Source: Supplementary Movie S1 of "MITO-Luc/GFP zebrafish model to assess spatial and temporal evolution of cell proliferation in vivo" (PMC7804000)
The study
The authors make transgenic zebrafish in which a mouse cyclin B2 promoter fragment, regulated by the transcription factor NF-Y, drives firefly luciferase and GFP. They test whether these reporters can be used to follow cell proliferation in living embryos and adults.

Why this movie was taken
It is part of the basic description of GFP in unperturbed early embryos. One living, dechorionated embryo of the multi-copy line MITO-Luc/GFP1, embedded in low-melting agarose, is filmed on a confocal microscope from about 4 hours post fertilization (the supplement says 4, the main text 4.5). Single panel; green is GFP from the reporter. GFP lasts long (half-life about 26 h), so signal can outlast promoter activity; the authors also report yolk autofluorescence in wild-type fish. One image every 4 min for about 1.3 h; the printed clock runs from 0 to 4800 s. No scale bar; orientation and whether frames are single planes or projections are not stated.

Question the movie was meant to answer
Where is reporter GFP found in the early embryo, and what, if anything, changes in its distribution over the recording?

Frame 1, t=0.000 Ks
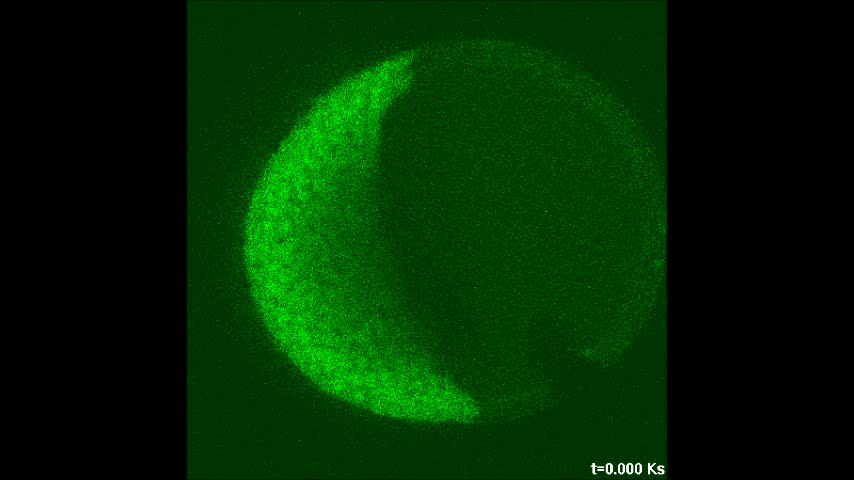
The embryo is a late blastula, a cap of dividing cells (the blastoderm) sitting on one large yolk cell. The cap consists of a thin enveloping layer over loosely packed deep cells. Beneath it lies the yolk syncytial layer, which continues around the yolk as a thin cytoplasmic film. In zebrafish at about this age, the fast synchronous cleavages have ended, zygotic transcription is under way, and the blastoderm is beginning to thin and spread over the yolk (epiboly). The reporter reads NF-Y-dependent cyclin B2 promoter activity, but stable GFP records accumulated expression rather than divisions happening now. The recording can therefore show where GFP-bearing cells are and whether they move.

At the start, GFP fills the blastoderm, a broad crescent along nearly half of the embryo's outline, and the yolk already bulges into its inner face. That shape fits doming, the onset of epiboly, though an oblique view could exaggerate the cap's reach. Signal is strong toward the outer surface and falls to less than half inward at the centre, perhaps because light is lost in deep tissue, so this need not mean lower expression there. The fine mottling may reflect individual cells, but nuclei and divisions are not resolved. The yolk interior carries only a weak, even haze, about a tenth of the outer cap's signal. The slightly brighter rim, with thin streaks just beyond one margin and a small isolated spot beside a gap, could be GFP in surface cytoplasm or autofluorescence. Such strong early signal probably includes maternally supplied GFP or mRNA, which this frame cannot separate from zygotic expression; in another zebrafish line, transgene GFP made in the egg was shared out to the blastomeres (PMC3142191).

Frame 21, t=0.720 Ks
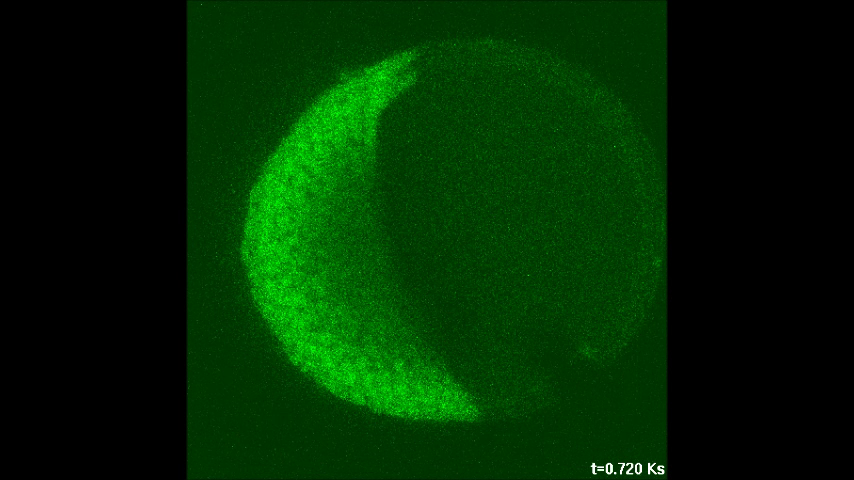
The blastoderm stays essentially in place over these 12 minutes. Its GFP-bearing margins end at about the same points along the yolk, and the cap has not thinned, so there is no clear further epiboly yet. In zebrafish at standard temperature, a margin that is only beginning to spread would move little in this time, and the recording temperature is not given.

The cap's outer surface does become less smooth, with a shallow flattened stretch on one flank and a slight bulge beside it. Deep cells shifting beneath the enveloping layer could reshape it this way, though a small tilt or change of focal plane could too. Much of the mottling is still recognisable from one 4-minute image to the next and then gradually loses its match, so it is tissue structure, probably slowly repacking cells, rather than pure image noise. Divisions still cannot be seen.

GFP remains confined mainly to the blastoderm at similar brightness, as expected for a long-lived protein that is retained in cells. Steady signal therefore says little about current promoter activity. The yolk interior keeps its weak haze and its faint rim persists, its source still unresolved.

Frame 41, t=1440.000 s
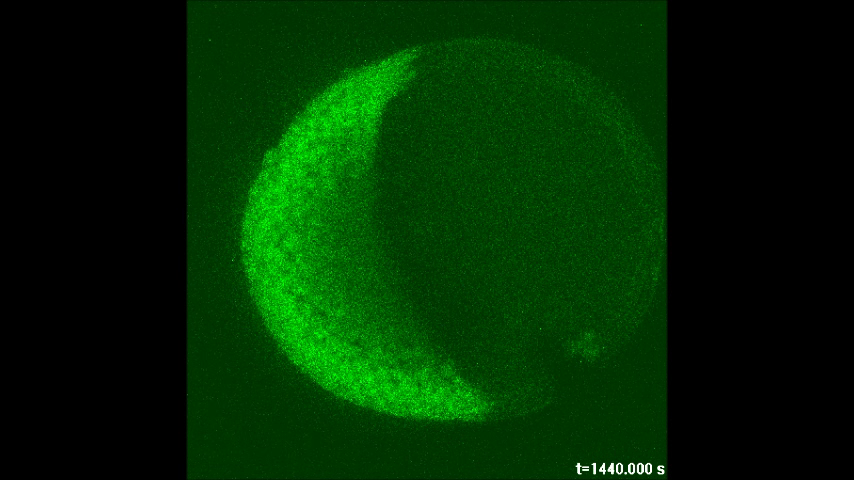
The blastoderm may be starting to spread over the yolk. Over these 12 minutes the GFP-bearing margin beside the streaks creeps along the yolk by about 3% of the embryo's width, or 3 to 4 degrees of its outline, while the opposite margin barely moves and does not retreat. Simple rotation in the image plane would make one margin retreat, so it fits poorly, but a tilt or focus change remains possible. The cap has not thinned, so this is at most very early epiboly. In zebrafish, spreading at this stage is triggered by expansion of the enveloping layer, while radial intercalation of deep cells thins the cap (PMC5364273); that intercalation goes inward about as often as outward (PMC3744077).

The earlier flattening of the cap's surface has smoothed out and a small step has appeared nearby, suggesting local, reversible rearrangement of surface cells. Small dark spots between brighter patches are perhaps gaps between deep cells; divisions remain unresolved.

The small isolated spot on the yolk cell, away from the blastoderm and beside the gap in the rim, grows into a larger patch. It could be pooled yolk-cell cytoplasm, a locally disturbed yolk surface or autofluorescence; its isolation makes migrating blastoderm cells unlikely.

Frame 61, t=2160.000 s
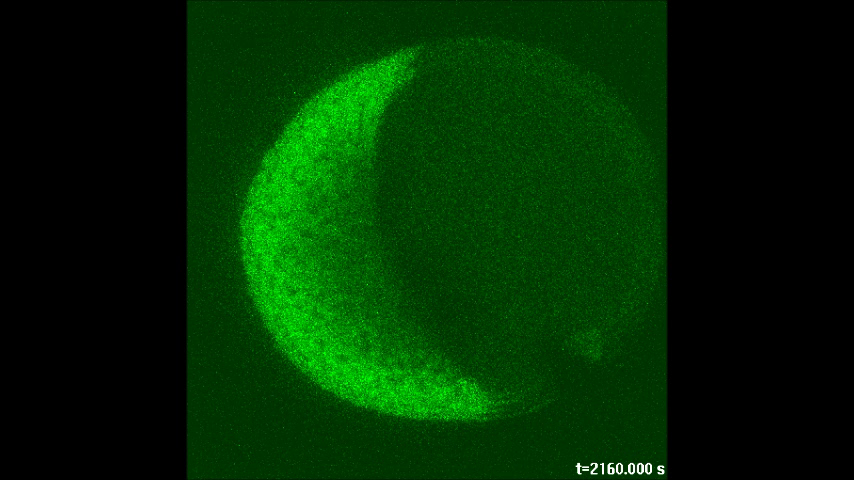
The blastoderm keeps creeping over the yolk on one side. The margin beside the streaks advances by a further 1.5% of the embryo's width, about 3 degrees of its outline, while the opposite margin stays put and the cap does not thin. The movement is slower than before but in the same direction, which supports slow early epiboly on that side; tilt or local reshaping still cannot be excluded.

The cap's outer contour changes too: the small step gradually flattens, leaving a smoother surface. Enveloping-layer cells may be settling over shifting deep cells, whose mottled packing also changes, though divisions remain unresolved.

Beyond the advancing margin, the faint streaks along the yolk surface, present since the start, become sharper within about four minutes. They may be cytoplasm or folds in the yolk cell's surface layer, which is continuous with the yolk syncytial layer; nothing shows that cells have migrated there.

The isolated yolk patch stays put but loses about a quarter of its signal and becomes more diffuse, and the far rim dims slightly. The blastoderm does not dim with them, so general bleaching fits poorly; a focus change or local spreading of surface cytoplasm is more likely.

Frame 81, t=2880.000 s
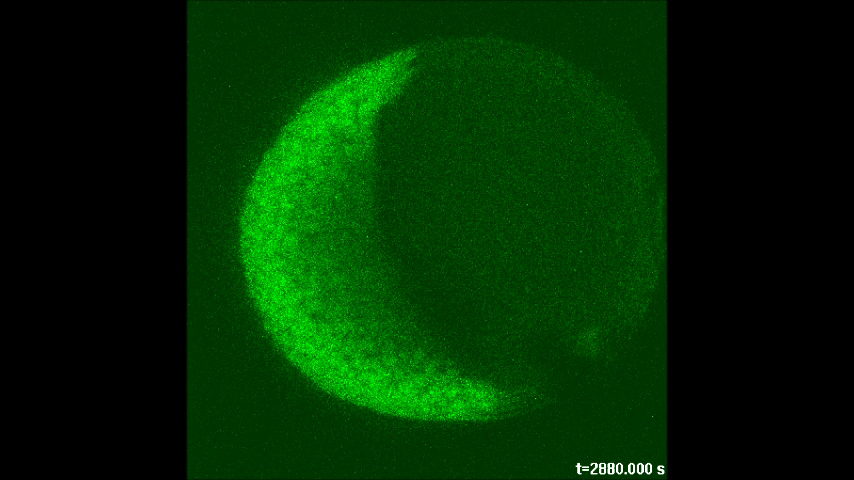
The blastoderm lengthens slightly along the yolk, again on one side only. The margin beside the streaks advances steadily through these 12 minutes by about 2% of the embryo's width, or 2 to 3 degrees of its outline. The opposite margin keeps its position and only its tip becomes more notched. The run of small steps in one direction fits slow early epiboly better than an isolated focus jump. The cap still does not thin and the yolk bulges into it no further, but that does not rule spreading out: in zebrafish, a blastoderm with most deep cells removed can still spread without normal deep-cell thinning forces (PMC5364273). Local rearrangement or a slowly changing tilt could produce the same shift.

Within the cap, the mottling partly carries over from one image to the next and is mostly replaced over the interval, probably as deep cells jostle and perhaps divide, though neither cells nor mitoses are resolved. GFP stays strongest in the outer part of the blastoderm, with no new domain appearing.

The yolk-surface streaks persist, whereas the isolated yolk patch loses about half of its signal in place, which weakens any idea of cells moving there. The far rim becomes slightly brighter, so the yolk-surface signals do not change together.

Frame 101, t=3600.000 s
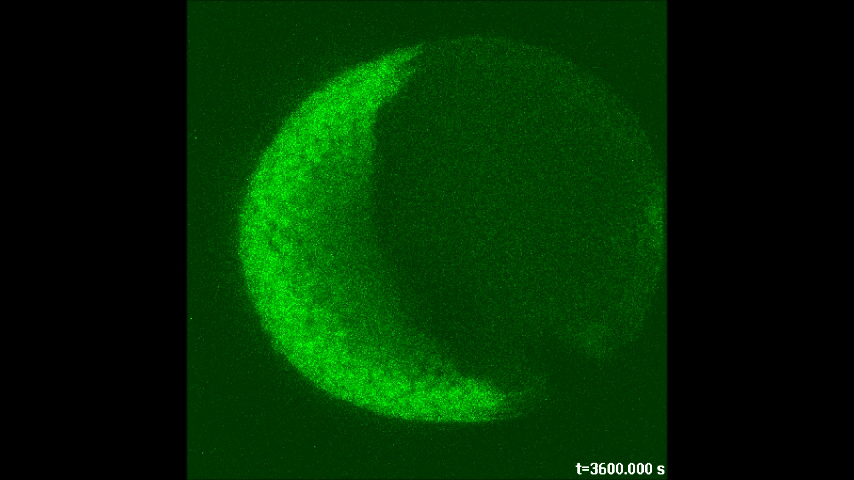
The one-sided spread of the blastoderm slows to a stop. The margin beside the streaks moves about 1% of the embryo's width farther along the yolk in the first eight minutes and then holds or slips back slightly. From the first image it has covered about 12 degrees of the outline, against about 3 for the opposite margin. That opposite margin sends out a faint, thin extension within four minutes, but it shortens again by the end, so it is a brief feature rather than a lasting advance. The cap's central depth changes by only a few percent. In zebrafish the margin normally goes from 30% to 50% epiboly, roughly 24 degrees on every side, in about 42 minutes (PMC3744077). Any epiboly here is therefore slow or seen obliquely.

GFP stays strongest in the outer blastoderm. Small dark spots remain there, perhaps gaps between cells or local differences in GFP, but mitoses remain unresolved.

On the yolk cell, the streaks fade and the isolated patch becomes fainter and more diffuse, while the rim opposite the cap brightens step by step. Because one place gains as another loses, general bleaching cannot explain both; cytoplasm may be redistributing in the yolk's surface layer, or a slight focus change may favour one part over the other.

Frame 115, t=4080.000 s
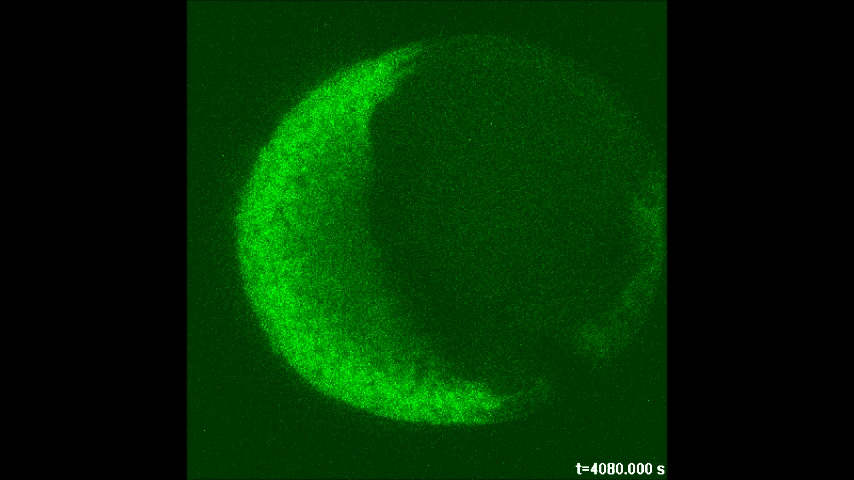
The blastoderm does not keep spreading over these 8 minutes. The margin beside the streaks stays within about half a percent of the embryo's width of its last position, the opposite tip holds its place while narrowing into fine prongs, and the whole cap shifts just under 1% of that width outward from the yolk with little thinning. The slow advance of the last hour has paused, and the small outward shift points to a drift or tilt.

The clearer change is in the yolk cell. The rim opposite the cap stays bright and extends along the yolk surface until a faint, uneven band reaches the formerly isolated patch, which has regained signal. The two are probably parts of one yolk cytoplasmic layer, thickening as cytoplasm flows or the cortex contracts. However, the weak haze in the yolk interior just inside this band also drops by about 40% at the last image, although the middle of the yolk keeps its level. A dimming interior beside a brightening surface is what a changed optical level could give, so flow is not established. No cells are seen travelling there, and the blastoderm does not brighten in parallel, so a general gain in signal is unlikely.

GFP remains strongest in the outer blastoderm, where the dark spots shift or vanish; divisions remain unresolved.

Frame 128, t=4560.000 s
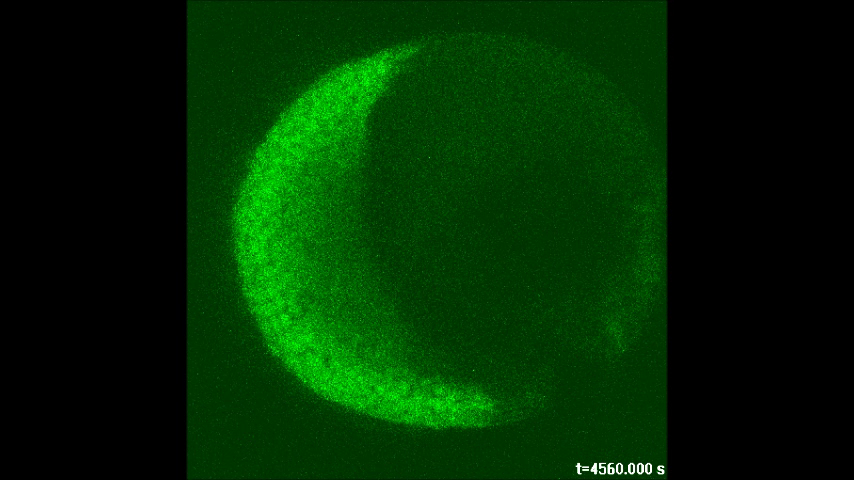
The yolk cell's interior changes most in these 8 minutes. A dark zone opens on its side away from the cap, beside the bright surface band, and expands toward the blastoderm until the middle of the yolk has lost most of its weak haze. That haze is probably yolk autofluorescence or scattered light, so its loss need not involve GFP. At the same time the embryo's outline enlarges by about 1% and the deeper part of the cap dims by roughly 14%, while its outer cells dim only slightly. The optical level has probably moved deeper, toward the embryo's widest part, where more yolk absorbs or scatters the light; a physical change in the yolk is possible but not needed. Loss of stable GFP from deep cells within 8 minutes is unlikely.

The blastoderm shows no further spreading. One GFP-bearing margin keeps its reach while its prongs merge into a single tapered tip, and the margin beside the streaks draws back by about 2% of the embryo's width, with thinner tissue behind it. Because this retreat coincides with the changed view, it is weak evidence that cells moved back.

The yolk-surface band persists at first, then fades, while its patch shifts outward and becomes smaller. This reversal weakens progressive cytoplasmic thickening as an explanation. GFP stays concentrated in the blastoderm, without a new domain or resolved divisions.

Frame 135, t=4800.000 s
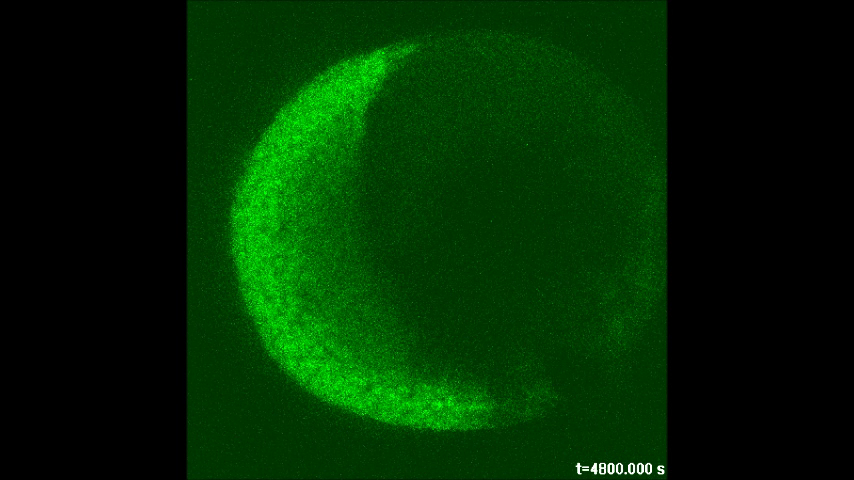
The blastoderm keeps its place over these last 4 minutes, again without spreading. One GFP-bearing margin keeps its reach while the tissue just behind its tip becomes slimmer, and the other ends within 1% of the embryo's width of its earlier point. Deep cells dim by a further tenth beneath the bright outer zone, and the yolk bulges slightly farther into the cap. Deep cells may be repacking, but the embryo's outline enlarges again and the dark zone in the yolk now occupies most of its interior, so a still deeper optical level explains these changes together more simply.

On the yolk cell, the streaks beyond the other margin brighten into a faint patch while the isolated patch and far band become more diffuse, which fits shifting surface cytoplasm or the same change of level, not arriving cells.

Over the whole recording, GFP stays mainly in the blastoderm. One margin crept about 12 degrees along the outline in the first 56 minutes, then gave back nearly half of that as the view changed. At standard temperature, zebrafish usually progress well into epiboly over these 80 minutes, so cooling, mounting or viewing angle may have slowed or hidden it. Persistent GFP does not establish ongoing division.

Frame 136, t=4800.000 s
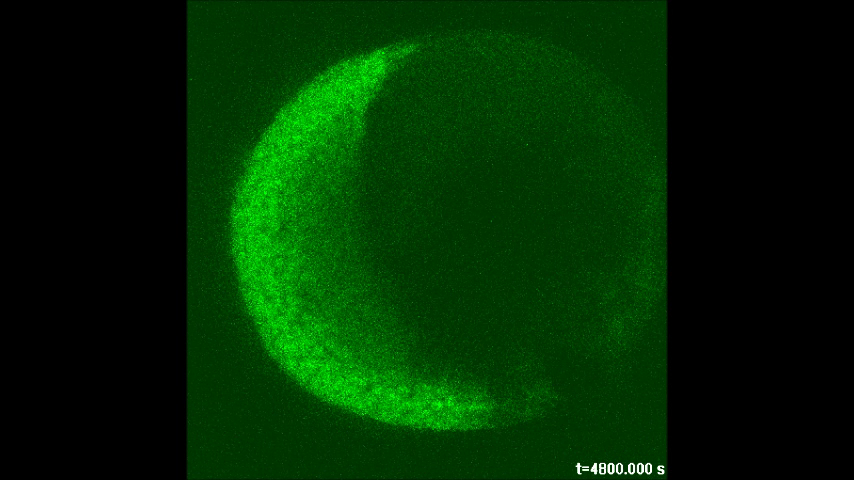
The embryo shows no change here: this image repeats the final time point, with the same clock and the same pattern of GFP, so no developmental time has passed. It adds no evidence for or against epiboly, deep-cell repacking or yolk-cell flow.

The final state leaves the stage uncertain. The GFP-bearing blastoderm spans roughly half of the embryo's outline, and the yolk bulges into its inner face, as it has since the start. If this plane contains the animal-vegetal axis, the margin is near the equator. In zebrafish, epiboly slows or pauses at about that point as the germ ring forms, which could also explain why spreading stopped. However, a cap that is still nearly a third as deep as the embryo is wide fits doming better than 50% epiboly, when the blastoderm is much thinner. An oblique section through a dome-stage embryo could give both the long arc and the deep cap, so the stage remains a guess.

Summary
The late-blastula embryo carries a blastoderm cap of enveloping-layer and deep cells on one yolk cell that already domes into it. Its NF-Y-responsive cyclin B2 reporter has loaded that cap with stable GFP at 0 s. The yolk interior carries only a weak haze, about a tenth of the outer cap's signal.

From about 720 to 3360 s, the margin beside the yolk-surface streaks advances in small steps, about 12 degrees of the outline from its starting position, while the opposite margin gains about 3. Central depth changes by only a few percent, and the outer contour is briefly reshaped at 720 and 1440 s. The advance then stops, and by 4800 s nearly half of it is lost.

From 4080 s the yolk haze disappears, first beside the far surface and then toward the cap, until most of the interior is dark at 4800 s. Over the same minutes the outline enlarges by about 3% and the deep cap dims by about a fifth. A deeper optical level would explain all three, and makes the margin's late retreat unreliable. Faint yolk-surface patches come and go. Neither cells nor divisions are resolved.

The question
Reporter GFP lies overwhelmingly in the blastoderm, strongest toward its outer side, in every frame from 0 to 4800 s. Signal in the outer cap varies by less than 10%. The yolk's haze, rim and patches may be GFP in surface cytoplasm, autofluorescence or scattered light.

The distribution changes only modestly: a slow, mostly one-sided margin advance to 3360 s with partial reversal, and dimmer deep tissue by 4800 s. No new domain appears. The movie therefore answers "where" clearly at tissue level, but "what changes" only partly. The early advance is probably slow spreading, although tilt is not excluded; the late changes probably come largely from the view. It does not show when or where cells divide, since long-lived GFP outlasts promoter activity.

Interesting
1. The whole blastoderm is strongly fluorescent from the first frame, soon after zygotic transcription usually begins. Much GFP may be maternal, as protein or mRNA, as in another transgenic line (PMC3142191); I am moderately confident. Reciprocal outcrosses, comparing embryos that inherit the transgene only from the mother or only from the father, would test this.

2. One margin advances for most of an hour without the cap thinning. In zebrafish, enveloping-layer expansion triggers spreading while deep-cell intercalation thins the cap (PMC5364273), so the two can separate; an oblique view, cooling or mounting could also hide normal epiboly. Confidence is low about the cause. Temperature-controlled 3D imaging with membrane and nuclear labels, staged against unmounted siblings, would distinguish these.

3. The yolk haze darkens within about 12 minutes, after patches on the yolk surface brighten and fade on either side of a persistent gap. A deeper optical level explains the darkening best, with moderate confidence; cortical contraction or cytoplasmic flow may contribute to the patches, with low confidence. Z-stacks with an actin reporter would separate these, and wild-type siblings would test autofluorescence.

